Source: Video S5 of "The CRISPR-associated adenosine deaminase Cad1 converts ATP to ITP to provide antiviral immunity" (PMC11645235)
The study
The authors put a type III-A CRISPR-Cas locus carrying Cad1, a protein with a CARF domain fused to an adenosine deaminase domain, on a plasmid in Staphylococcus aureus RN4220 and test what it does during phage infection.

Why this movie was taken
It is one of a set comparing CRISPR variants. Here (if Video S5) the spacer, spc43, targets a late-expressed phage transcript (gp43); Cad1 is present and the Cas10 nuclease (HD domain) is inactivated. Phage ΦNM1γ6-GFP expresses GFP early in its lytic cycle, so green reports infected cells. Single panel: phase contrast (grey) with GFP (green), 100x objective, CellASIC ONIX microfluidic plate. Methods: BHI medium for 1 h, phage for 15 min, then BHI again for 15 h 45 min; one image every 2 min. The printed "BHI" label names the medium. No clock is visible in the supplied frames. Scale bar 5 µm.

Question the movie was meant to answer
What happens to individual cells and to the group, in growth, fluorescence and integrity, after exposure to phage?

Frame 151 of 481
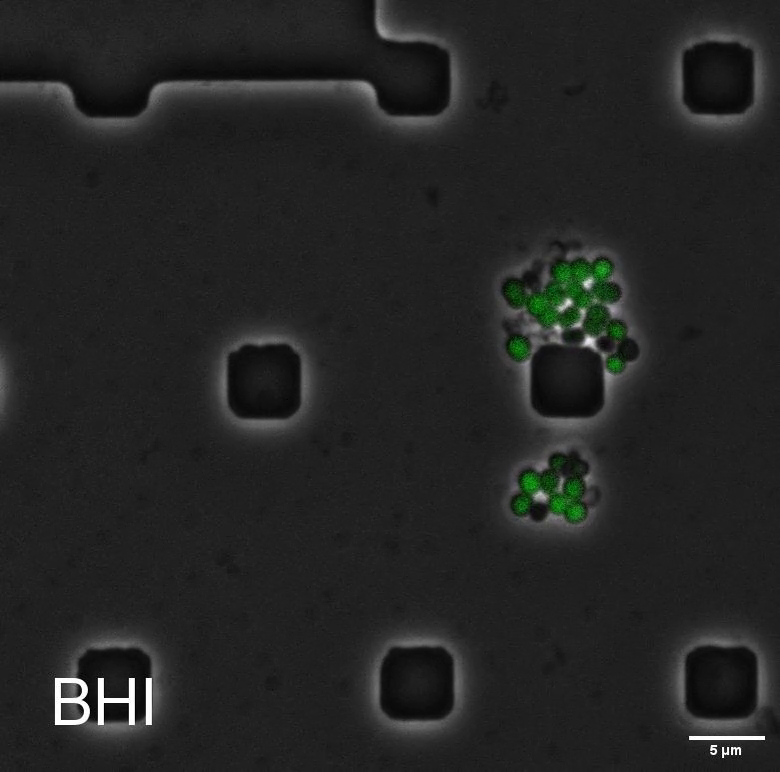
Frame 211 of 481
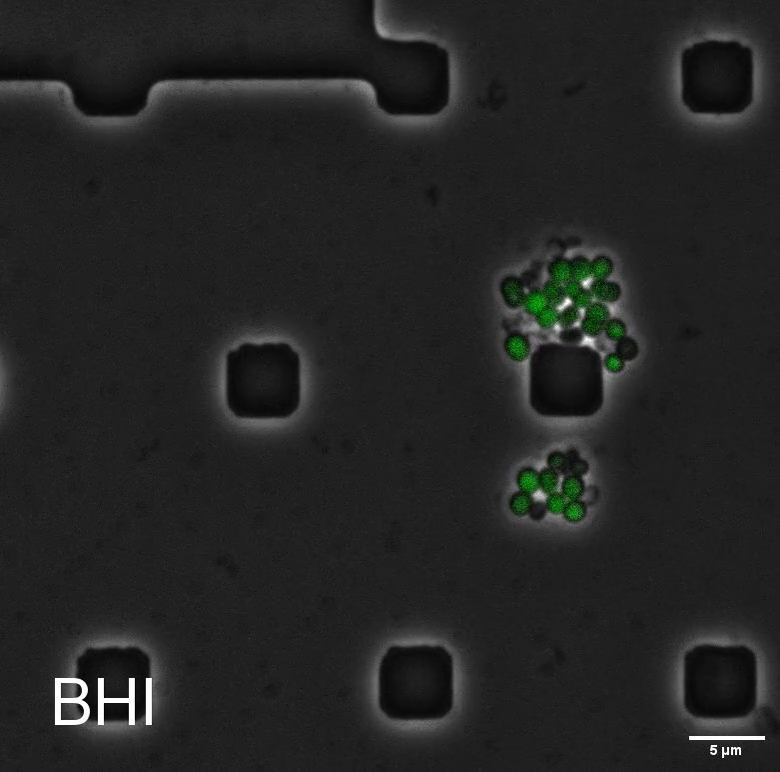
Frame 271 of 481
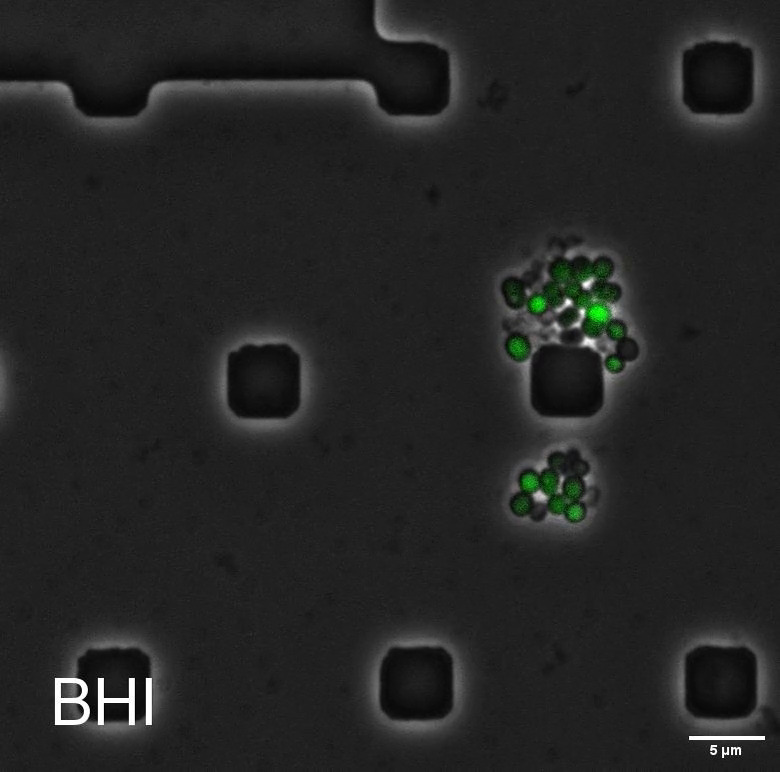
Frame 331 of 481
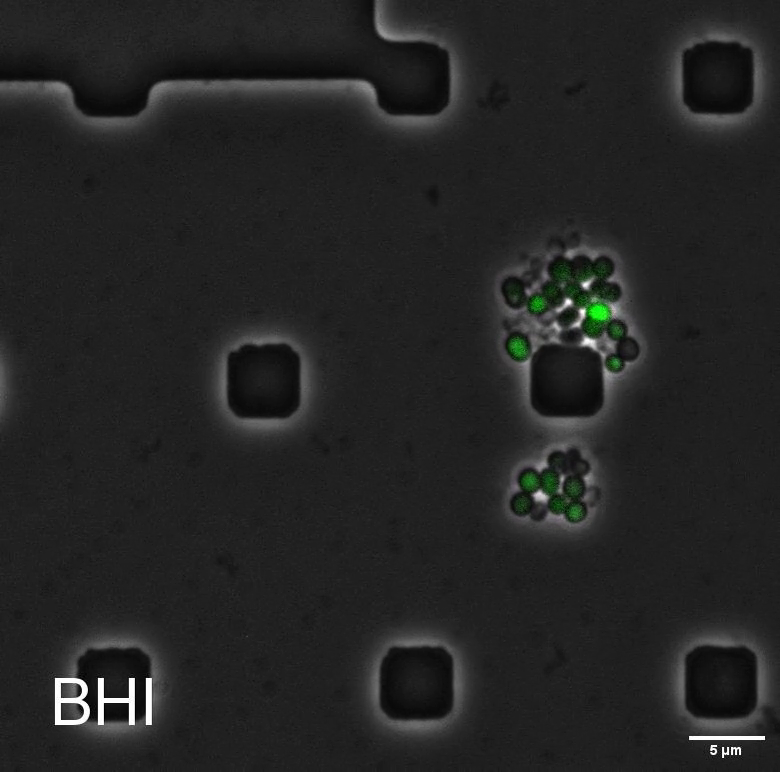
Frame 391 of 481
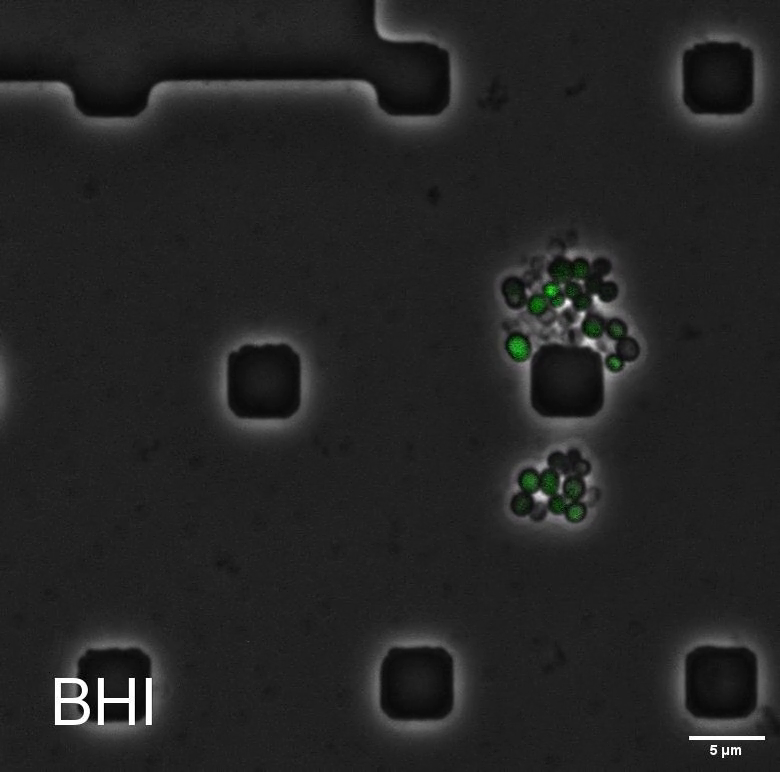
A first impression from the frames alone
Two joined halves of one stalled cell take opposite fates: one reactivates GFP and bursts, the other stays restrained. Seen: a swollen infected cell resolves into two joined lobes by about 380-400 min. The upper lobe then brightens for hours without shrinking until it saturates (frames 234-331), with pair total GFP nearly tripling, and vanishes within one frame. The lower lobe stays dim, intact and GFP-positive to the end. Inference: septation was completed during the stall, because GFP differs sharply across the boundary and one half emptied alone. The halves shared cytoplasm earlier, so unequal inheritance of phage genomes, CRISPR plasmid, cyclic oligoadenylate, Cad1 or ATP could decide which escapes. Division after infection may therefore break containment by separating phage from its inhibitor.

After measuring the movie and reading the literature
One half bursts, its sister later pales
In one traced case, an infected staphylococcus slowly enlarged into two joined halves; one half made a second wave of phage-encoded GFP for almost four hours and burst, while the other stayed dim and dark for nearly three more hours and then abruptly turned pale without bursting.

First, what could not be tested. The movie has no marker for membrane, phage DNA, plasmid, cyclic oligoadenylate, Cad1 or ATP, and I could trace only one pair securely. The proposed cause, unequal sharing of phage and inhibitor, is therefore untested.

What is seen, in 1 of 1 traced pair: a single body about 1.1 µm long at frame 57 enlarges to about 1.9 µm by frame 200, and a waist and two GFP lobes appear around frames 180-200. Whether this is growth or swelling is open. From about frame 205-220 the upper lobe gains GFP, from about 40 to above 225 with clipping. At frame 332 it is gone, while the lower lobe keeps its GFP. GFP mixes quickly in open cytoplasm, so the halves were very probably sealed by then. A septum already present at infection is not excluded.

The reader's 'stays restrained and intact to the end' needs correcting. At frame 416, 168 minutes after the burst, the lower lobe's phase value steps from 21 to 46 while its surroundings do not change. That suggests lost cytoplasmic density. Against calling it death, GFP did not drop at that step, and its later fall accompanies dimming of the whole cluster.

Does the difference need partition? Five sites in the cluster show late GFP rises, among roughly 30 infected cells by eye, so one rising half beside a quiet one would be common by chance. In the no-spacer control, where Cad1 should not be triggered, a joined pair brightens over about 95 minutes and both lobes are lost together at frame 147; another bright cell lasts to frame 223. Slow brightening and late bursting are thus not in themselves escape from Cad1. Evidence also points away from pure chance: two of the five risers touch, and in the early-target Cad1 movie one cell brightens only after its touching neighbour empties, with both lost about 108 minutes apart. New infection remains possible, though no clearance was detected between frames 152 and 235.

The paper says that some cells of this construct lyse, and Figure 7E shows this lobe bright at 600 minutes without comment. The nearest independent paper, on Cam1, reports the same mix of arrest and some lysis. What is left as new is one example of joined halves ending differently.

A membrane dye and phage-DNA label, with counts of septating and non-septating infected cells, would separate partition, chance and reinfection. I rate this a modest new case of known cell-to-cell variation.

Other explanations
1. Unequal inheritance at septation (the reader's). For: GFP lobes resolve f180-200 and upper GFP departs from about f205-220. Against: nothing partitioned is visible; n=1; other cells rise with no traced twin; the no-spacer joined pair had equal fates (1 of 1). About 0.2; untested rather than excluded.
2. New infection of one half by phage from lysing neighbours. For: GFP appears 20-25 min after phage arrival in the first wave, nearby cells empty at f150-152, two risers touch, and MMC6 shows sequential brightening. Against: a detector that finds the f332 burst finds no clearance in the cluster between f152 and f235, so the nearest source is about 110 min before the rise; flow should carry phage away; phage from outside the field cannot be excluded. About 0.15.
3. Two compartments already present inside one round-looking body at infection. For: crowding and noise before f54. Against: a single outline and continuous lengthening from f57; flat GFP profile to f165. About 0.2. It would leave the unequal fates but remove 'division during the stall'.
4. Display artefact. Rest of cluster dims while upper lobe rises; drift small. About 0.02.
5. Escape-mutant phage in one half. No evidence for or against. About 0.05.
Rival 3 concerns timing and can hold together with the others.

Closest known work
PMC11645235 (source, opened): same movie and construct; arrest with some lysis. Differs: no sister-half analysis.
PMC10808066 (Cam1, passages opened), nearest independent result: same phage, spc43, no Cas10 nuclease; GFP, growth stop, 'some also undergoing lysis'. Differs: other effector; no sister comparison in passages read.
PMC11708336 (Csm6/Cas10, passages opened): single sorted GFP-positive arrested cells vary in regrowth, under 25% of wells with Cas10HD. Differs: regrowth, not paired halves.
PMC12715507 (Chp, passages opened): GFP-positive arrest with spc43. Differs: no sisters in passages read.
PMC9927085 (passages opened): lambda burst size varies between cells. Differs: E. coli, no CRISPR.
PMC5303824 (passages opened): lytic development followed by division in 5/1,371 lambda-infected cells. Differs: no joined halves with unequal lysis in passages read.
PMC10561596 (abstract only): single-cell variability of CRISPR clearance. Not opened.
Left as new: one traced example of two joined halves of one arrested, infected cell ending differently. My searches covered titles and abstracts of open papers only.

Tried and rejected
- GFP valley depth as a septum clock: dip only 15-18% and reversed later by glow; gives a range only.
- Early divergence at f150: a bright neighbour emptied then.
- Slight lower-lobe rise f230-330 (48 to about 60) as shared reactivation: mostly spill-over, since it drops to 41 at the burst.
- Lower-lobe GFP fall after f420 as proof of death: rejected, the whole cluster dims then and GFP did not fall at the phase step.
- Full independence of risers: two of five touch, so only a tentative account.
- MMC6 pair as a strict replicate: right cell empties f230-231, left brightens from about f240 and empties f284-286, about 108 min apart; common origin not traceable as the cluster moves.
- Rise map in MMC5: 70 regions from whole-field brightness swings, unusable. In MMC6 cluster movement inflates the map, so cases were checked by eye.
- Width measurement: leaks into neighbours at several frames; length used. Lengths before f57 reflect the cell moving into the line and were not used.

